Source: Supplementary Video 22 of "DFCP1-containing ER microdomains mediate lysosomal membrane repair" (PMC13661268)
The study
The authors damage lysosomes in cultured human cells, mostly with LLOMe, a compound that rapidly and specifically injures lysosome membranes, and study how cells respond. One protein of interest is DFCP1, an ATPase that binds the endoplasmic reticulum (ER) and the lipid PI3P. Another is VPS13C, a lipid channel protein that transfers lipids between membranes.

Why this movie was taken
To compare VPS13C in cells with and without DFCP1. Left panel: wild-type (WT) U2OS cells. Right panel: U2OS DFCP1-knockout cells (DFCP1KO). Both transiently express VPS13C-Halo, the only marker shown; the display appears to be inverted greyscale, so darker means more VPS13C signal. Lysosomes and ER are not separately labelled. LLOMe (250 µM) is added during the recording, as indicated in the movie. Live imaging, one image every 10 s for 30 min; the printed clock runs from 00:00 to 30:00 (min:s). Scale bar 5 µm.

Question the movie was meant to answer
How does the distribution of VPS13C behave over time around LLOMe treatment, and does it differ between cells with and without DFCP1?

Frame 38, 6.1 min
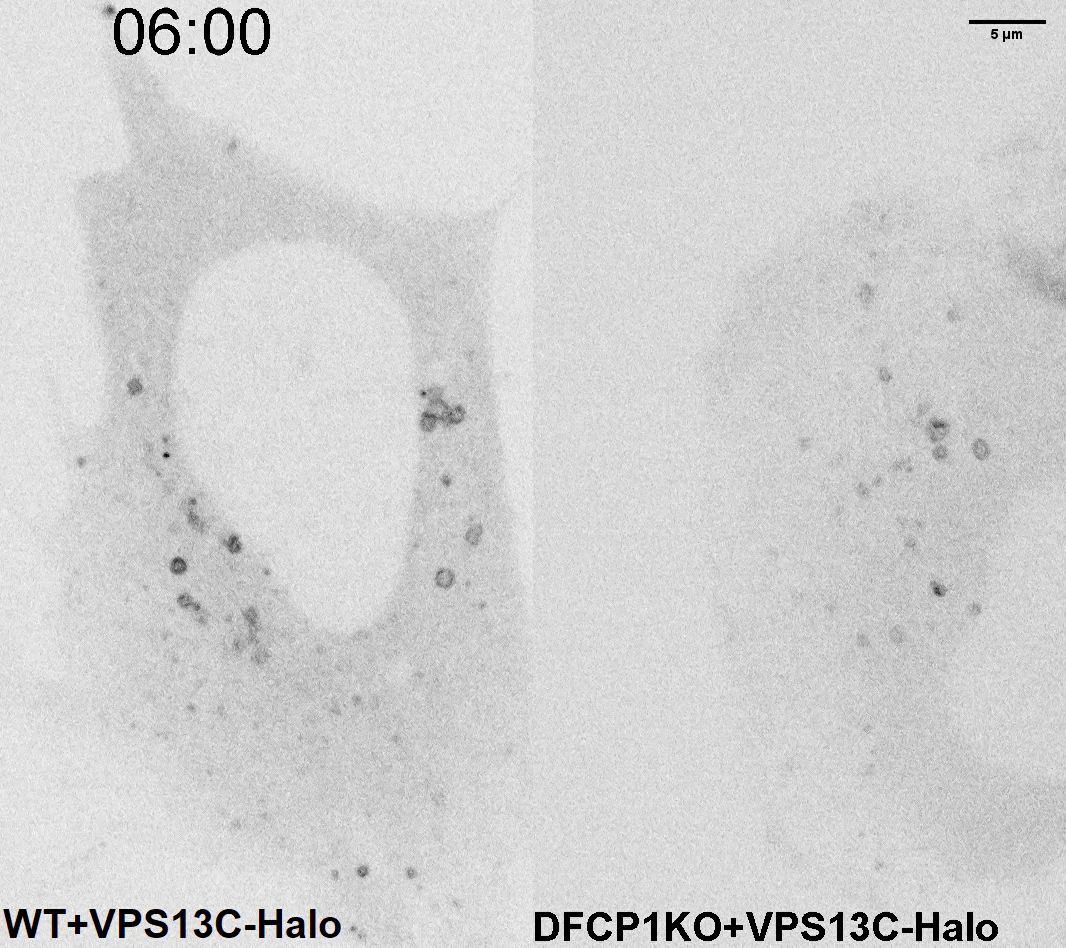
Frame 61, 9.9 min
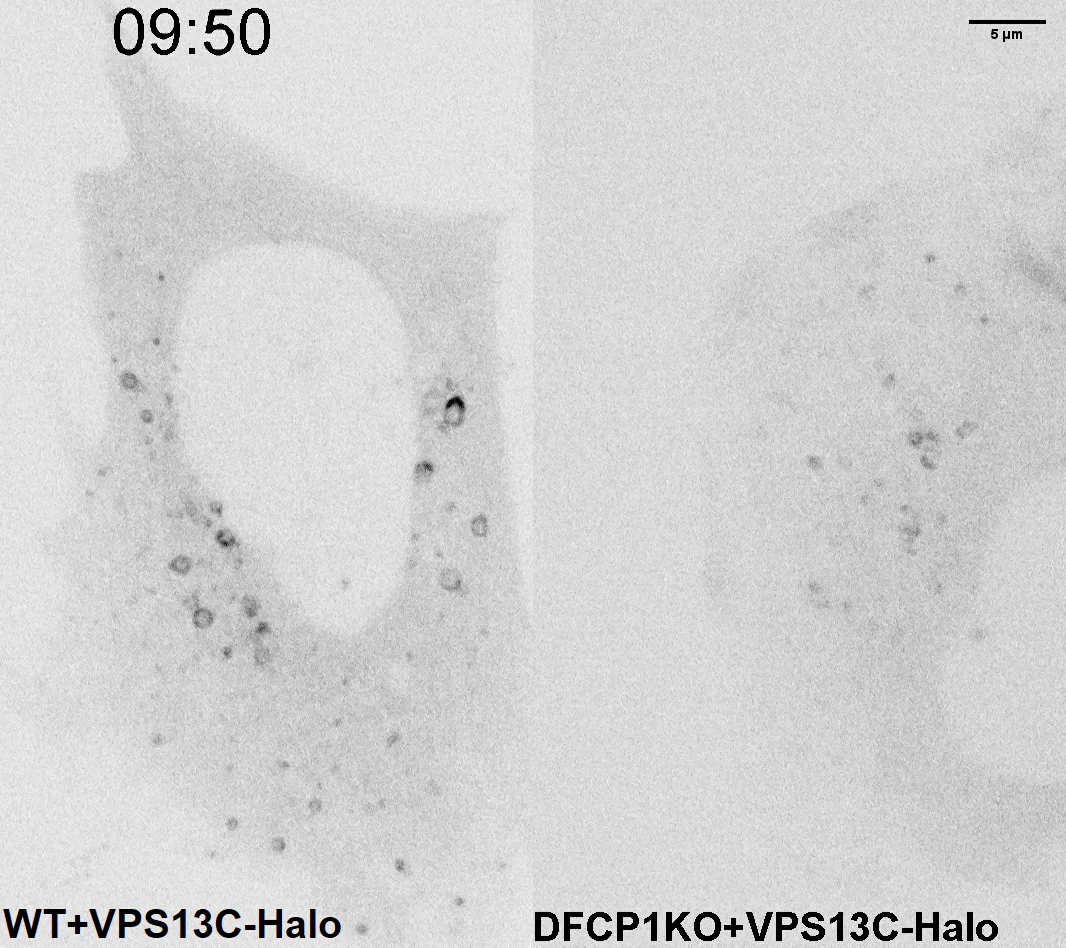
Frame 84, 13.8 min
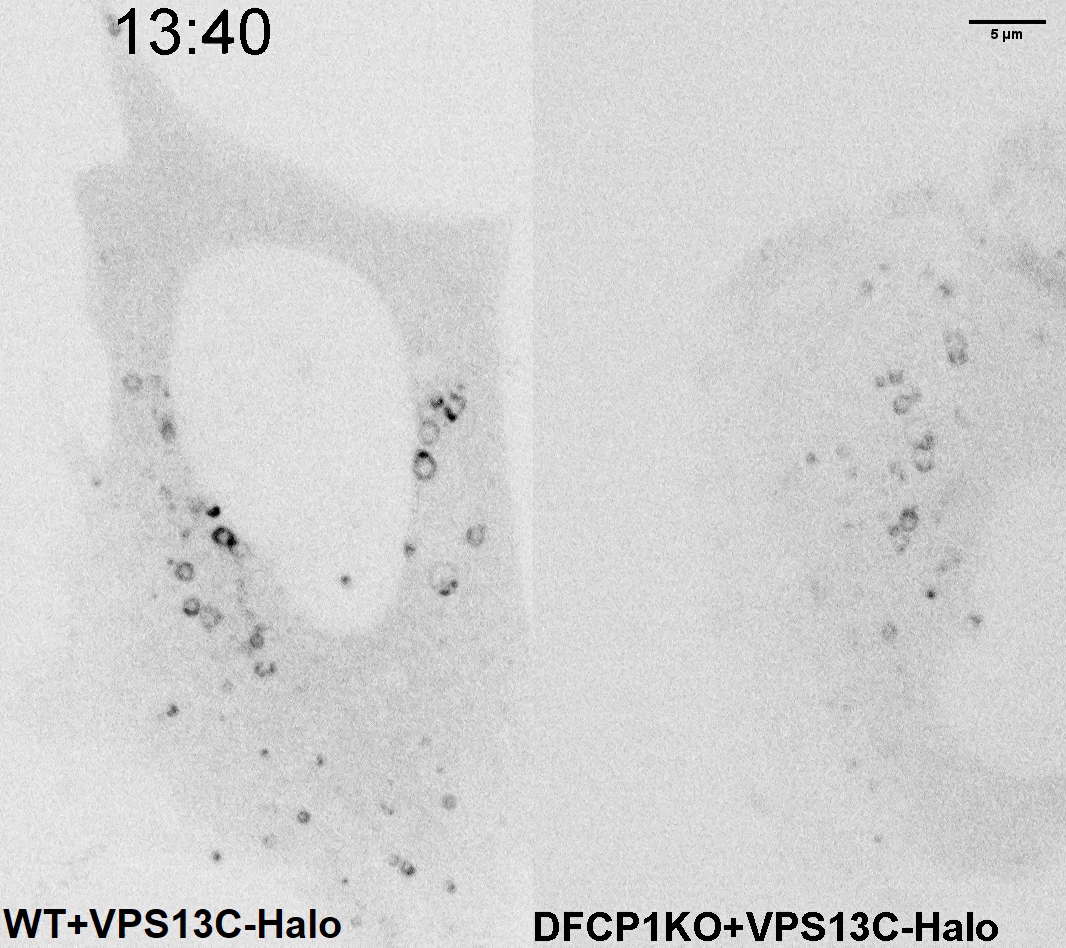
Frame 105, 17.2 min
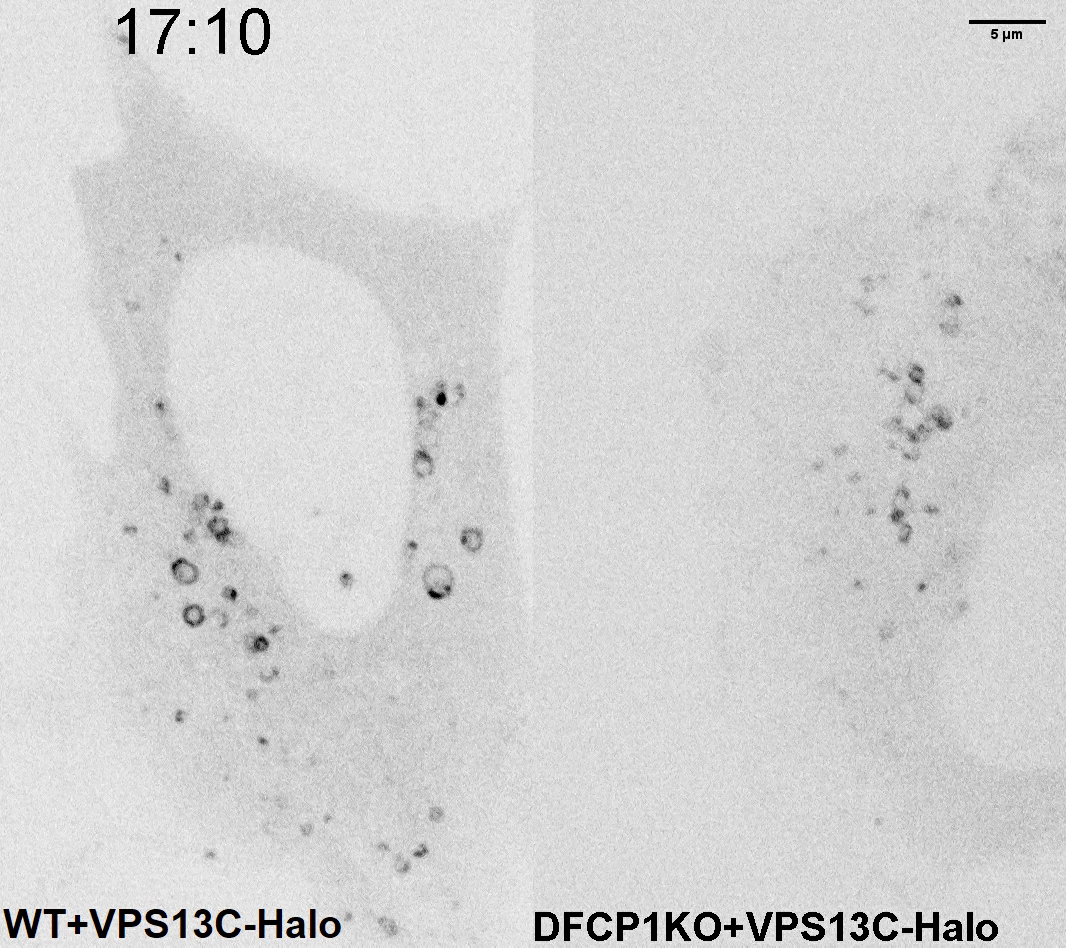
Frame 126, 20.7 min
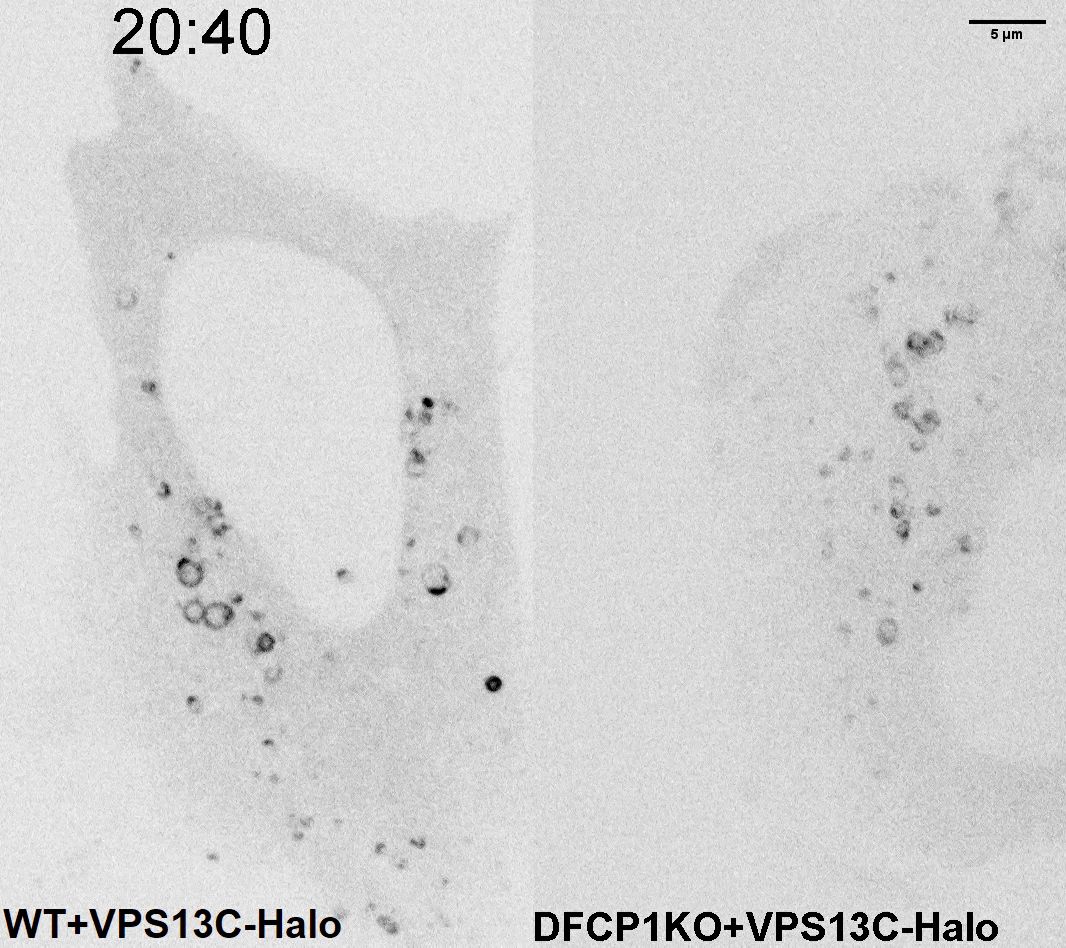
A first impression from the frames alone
One organelle seems to load VPS13C in distinct episodes: even, nearly empty, capped, then even again. Seen: the first ring to strengthen after LLOMe (about 02:50) is evenly labelled and dark up to about 06:40, with fluctuation, and pale at 07:30-09:50. A dense spot then appears on one side at about 10:10 and becomes the long-lived crescent of a visibly larger ring (14:20-26:30). By 27:20 label surrounds most of the rim. The structure stays within roughly 1 µm of one place throughout, so it is probably one organelle; the earlier notes treat these as separate events. Inference: the first episode could be a whole-membrane damage response and the second a local one, such as a new ER contact or re-rupture, on a membrane changed by repair. If so, VPS13C recruitment is not a single on/off event per lysosome, and whole-cell curves would hide it.

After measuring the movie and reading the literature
Damaged lysosome reloads its repair protein after fading
After lysosome injury, the repair protein VPS13C first coats this lysosome evenly, partly fades, then returns as a dense patch on a larger ring; the paper already describes the even-to-patchy-to-diffuse sequence, but I did not find the partial fade in the passages I read.

First, what could not be tested: this movie has one marker, one plane and one WT cell, so DFCP1, ER contact, swelling and a second rupture are all inference. No z-stack exists to exclude focus. The only other VPS13C movie opened, Video 21, shows no fade on its single inset lysosome, whose VPS13C total stays within 159-190.

What is seen: one perinuclear ring can be followed from before LLOMe to frame 64. Its VPS13C rises from 6.8k to about 24k within minutes, spread evenly. It fades to about two thirds, so 'nearly empty' overstates the total. At about frame 61 dense label appears on one side of the pale, complete ring and becomes two spots. Only afterwards does the opposite rim become undetectable, at frames 73-80, and a larger faint ring emerges around the spots: radius 8-9 px before, about 15 px later. Label doubles, a crescent moves around the rim, and finally covers most of it.

The episodes are thus mostly real, with two corrections: the trough is partial and uneven, and the cap starts before the rim is at its emptiest. Identity is firm to frame 64 and probable later, because the spots persist; a vacuole arriving or fusing is the main rival.

Sustained fade and reload is clear in 3 of 5 hand-followed rings (target 0.68 then 1.92, A 0.66 then 1.91, B 0.58 then 2.12), with clear enlargement in 2 of those 3. Against independence, their traces overlap in time and correlate. A shared dip at frames 56-60, and an upper-right pair that falls until frame 66, leave some room for focus. Against focus, two other objects brighten strongly while the target stays low, and ring A keeps a sharp rim.

The main sequence is already in the source text: uniform recruitment, then cup-shaped DFCP1 microdomains, then diffuse label. A new ER contact fits that account; a second rupture has no evidence here. Only the partial loss before the second rise is left, and Fig. 6 stills could not be viewed. A slight whole-cell plateau agrees that population curves would hide it, but the KO trace also rises twice, so the second rise is not shown to need DFCP1. Related papers report binding to swollen lysosomes, transient recruitment in HeLa and loss then return of BLTP3A, but no matching trough in passages read. It is a modest lead from one cell.

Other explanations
(1) Two organelles: an unlabelled vacuole arrives beside, or fuses with, the small ring and the spots mark the contact; 22%. For: radius goes from 8-9 to about 15 px with no resolved rim between, and label inside the big ring at frames 83-101 could be a remnant. Against: spots keep place and spacing through the gap, and ring A enlarges while its rim stays visible.
(2) Focus or z movement alone; 13%. For: shared dip at frames 56-60, the upper-right pair falling to frame 66, and target, A and B traces correlating at 0.82-0.92 (partly because of their shared late rise). Against: other objects brighten strongly while target and A stay low; the rim of A stays sharp. A z-stack is needed and does not exist here.
(3) Dilution on a growing surface, with label leaving the optical section; may contribute and is not excluded.
(4) Second rupture: no evidence for it and not testable here.

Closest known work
PMC13661268 (source, opened) is nearest: same even, focal, diffuse sequence. Left as new: only the partial fall before the second rise, and its coincidence with a larger ring.
PMC12081312 (opened at keywords): VPS13C recruited by LLOMe, lasting at least 30 min in two lines, transient with a peak near 10 min in HeLa; no second episode on one lysosome in passages read.
PMC13328759 (opened at keywords): VPS13C binds lysosomes under mechanical tension or hypotonic swelling through a mode separable from damage binding; could explain more label on enlarged rings, but no two episodes on one lysosome in passages read.
PMC12583604 (opened at keywords): BLTP3A, a related protein, leaves lysosomes after LLOMe and re-associates through mATG8; similar loss-then-return, different protein and starting state.

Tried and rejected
Automatic circle fitting failed once the crescent formed (visible misfits), and the later radius fit was captured by the spots, so late sizes are read from the registered stack and radius map, and totals from hand-seeded windows. The tracker on ring C (flank ring) drifted; only a fixed box is used for it. The third left-cluster ring falls from 20k to 12k near frames 94-102 and then rises to 48k, but overlaps ring B and is not counted. The attempt on a second ring in Video 21 missed its target for part of the clip and is not used. Nuclear-edge sharpness was noisy. The rim-profile script had empty central bins, so only printed rim values are used. KO: the whole-cell trace also plateaus and rises again and some crescents are visible; this speaks against a simple DFCP1-only second phase, but single KO rings were not tracked. Rings were picked by eye because they were large and followable, not sampled.

